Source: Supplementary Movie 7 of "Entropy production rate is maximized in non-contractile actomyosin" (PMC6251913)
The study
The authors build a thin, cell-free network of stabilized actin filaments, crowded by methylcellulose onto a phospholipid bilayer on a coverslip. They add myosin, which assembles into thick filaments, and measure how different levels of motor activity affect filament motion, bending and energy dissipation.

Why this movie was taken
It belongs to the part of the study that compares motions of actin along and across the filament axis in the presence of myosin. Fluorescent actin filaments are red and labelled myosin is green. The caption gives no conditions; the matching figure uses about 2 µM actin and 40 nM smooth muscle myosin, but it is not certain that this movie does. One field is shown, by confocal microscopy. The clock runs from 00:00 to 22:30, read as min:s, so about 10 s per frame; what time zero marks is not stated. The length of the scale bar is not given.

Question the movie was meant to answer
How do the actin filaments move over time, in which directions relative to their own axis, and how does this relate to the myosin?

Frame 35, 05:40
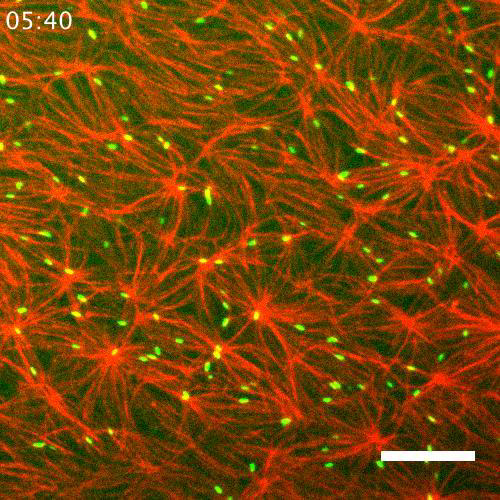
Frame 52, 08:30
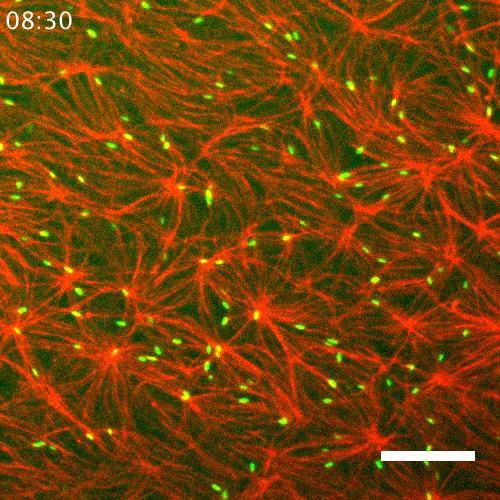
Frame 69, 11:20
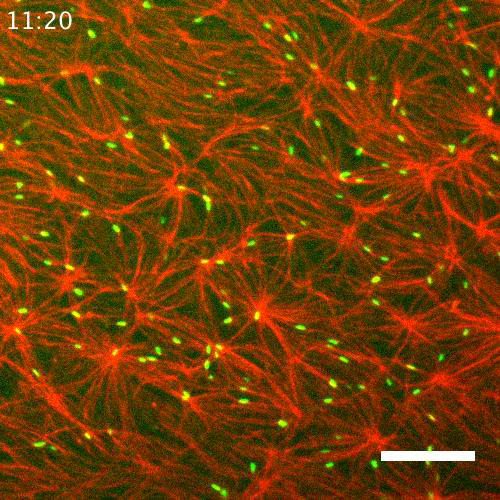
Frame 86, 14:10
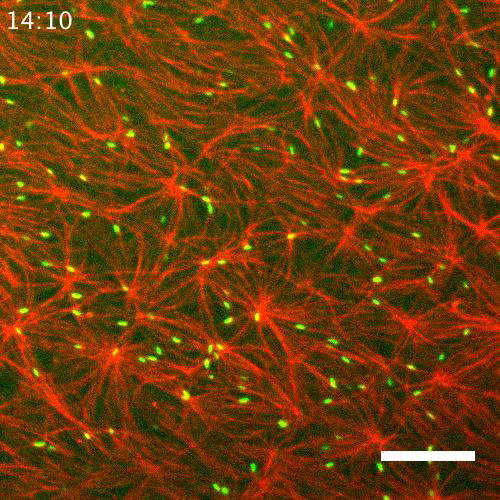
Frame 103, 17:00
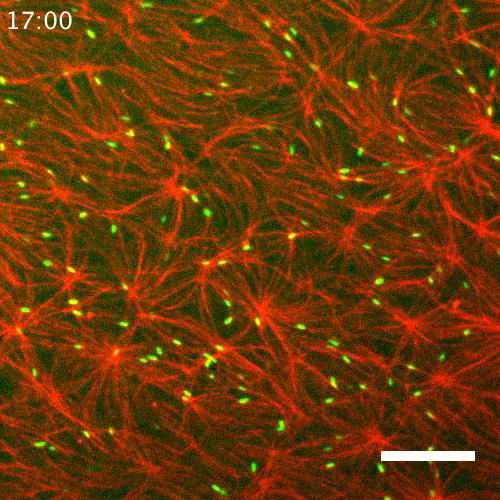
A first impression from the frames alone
A star-shaped actin focus that gains a thick filament slowly becomes more like a vertical through-bundle. At the start this focus is a radial star without obvious myosin. A thick filament appears on it at about 03:30 and stays. From about 17:00 to the end, its actin reads increasingly as a bundle running from the strand above, past the myosin, down toward the myosin pair below, and the radial spread looks weaker. The foci keep their spacing, so this is a change of form without contraction. A motor bound off-centre could gather filaments into one dominant line of tension. Crowding-driven zipping of two opposed arms would look similar. The notes treat the foci as stable and miss this slow change of symmetry.

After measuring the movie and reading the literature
Actin star's change not tied to motor's arrival
A motor filament does land on a star-shaped knot of actin that later looks more like a vertical strand, but the change is small, depends on how it is measured, is matched by several of the other knots in the field, and cannot be assigned to that motor from one event.

The tests this claim most needs either fail or cannot be run. There is no motor-free or blebbistatin control for this field. Foci that never carry a motor also elongate (4 of 31 by at least 0.05), and 11 of 59 foci, this one included, show as large a sector change over the movie.

In this sheet of stabilised actin, filaments converge on star-like foci. The first reader saw one gain a motor filament and become a vertical bundle, and proposed that the off-centre motor gathered its arms.

The landing is real. A blurred spot lies over the focus at frames 17-21; at frame 22 a sharp filament is on its edge and it is still there at the end. By the end the core looks thinner, with struts above and below.

The change of symmetry is weaker than it looks. Early frames are clipped and red fades by 23%; after histogram matching the core barely dims. Anisotropy goes from 0.103±0.022 to 0.123±0.023. A fixed mask gives a clearer rise, but about an oblique axis, and moving the centre by 4 px reverses the sign in about half of positions. The lower strut is as bright at frame 3 as at frame 131. The upward strut does strengthen, to a degree reached by 5.4% of sectors in the field, but mostly by frames 51-63 rather than from 17:00. The fading of the east arm was not reproduced with another mask and radius.

A neighbouring filament offers another candidate. It came up beside the focus, stayed about 5 min, and withdrew from about frame 82, turning roughly 100 degrees. The south sector brightens then by an amount reached in 0.3% of 723 sectors. However, only 14% of that sector is clear of the motor's own signal, the brightness is back to baseline by frames 99-107, and the field shifts by about 1 px near then. So the motion is seen and its effect is not shown.

Two of 59 foci gain a motor, and both rise, one of them by 0.032 only. That is too few to claim a rule.

The best account is ordinary rearrangement of existing arms in a stable network (about 60%). The paper reports transverse plucking and slow loss of order in such networks, and related bilayer work describes rotationally flexible myosin filaments. The passages and figures read do not follow this focus. What is left as new is one focus's history, of low interest.

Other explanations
1. The neighbouring thick filament, withdrawing from about frame 82, pulled or tightened the south arm. For: timing; step reached by 0.3% of 723 sectors. Against: 14% of the sector visible, brightness back to 172-183 by frames 99-107, whole-field shift of about 1 px at frames 84-96; one event. About 15%.
2. The landed motor gathered the filaments (first reader). For: up arm strengthens after frame 22; both foci that gain a motor rise (2 of 2: +0.032, +0.122). Against: target's rise is small, no step at frame 22, centre-dependent sign, 4 of 31 foci with no motor rise >=0.05. About 13%.
3. Passive zipping under methylcellulose. For: crowded filaments; slight narrowing of south-west strands near frame 85, by eye. Against: nothing decisive; no motor-free control. About 7%.
4. Bleaching and clipping alone. For: saturated early core. Against: up-arm gain survives matching. About 5%.

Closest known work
Nearest: PMC6251913 (opened), same movie: plucking, misaligned motors and slow loss of order in stable networks. Left as new: only the history of one focus. PMC7175421 (opened, passages): myosin II filaments on actin on a bilayer, with dwell, processive motion and rotational flexibility likely to let one connect several actin filaments; differs in assay and in dwell of seconds. PMC3545444 (opened, passages): myofilaments move along, break and compact membrane-bound actin into foci; differs in fragmentation. PMC6615854 (not opened; title and opening): modelled transformations of actin bundles.

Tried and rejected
Moving mask alone: false dark sector at frame 20 from loss of bright inner radii. Anisotropy as sole summary: sign depends on centre. Lower strut as new: rejected. East-arm loss as a finding: not reproduced. Neighbouring motor as best explanation: demoted after the a check visibility check. Movie 3 (MOESM4) as an arrival test: spots unresolved. A check failed; rerun as a check.

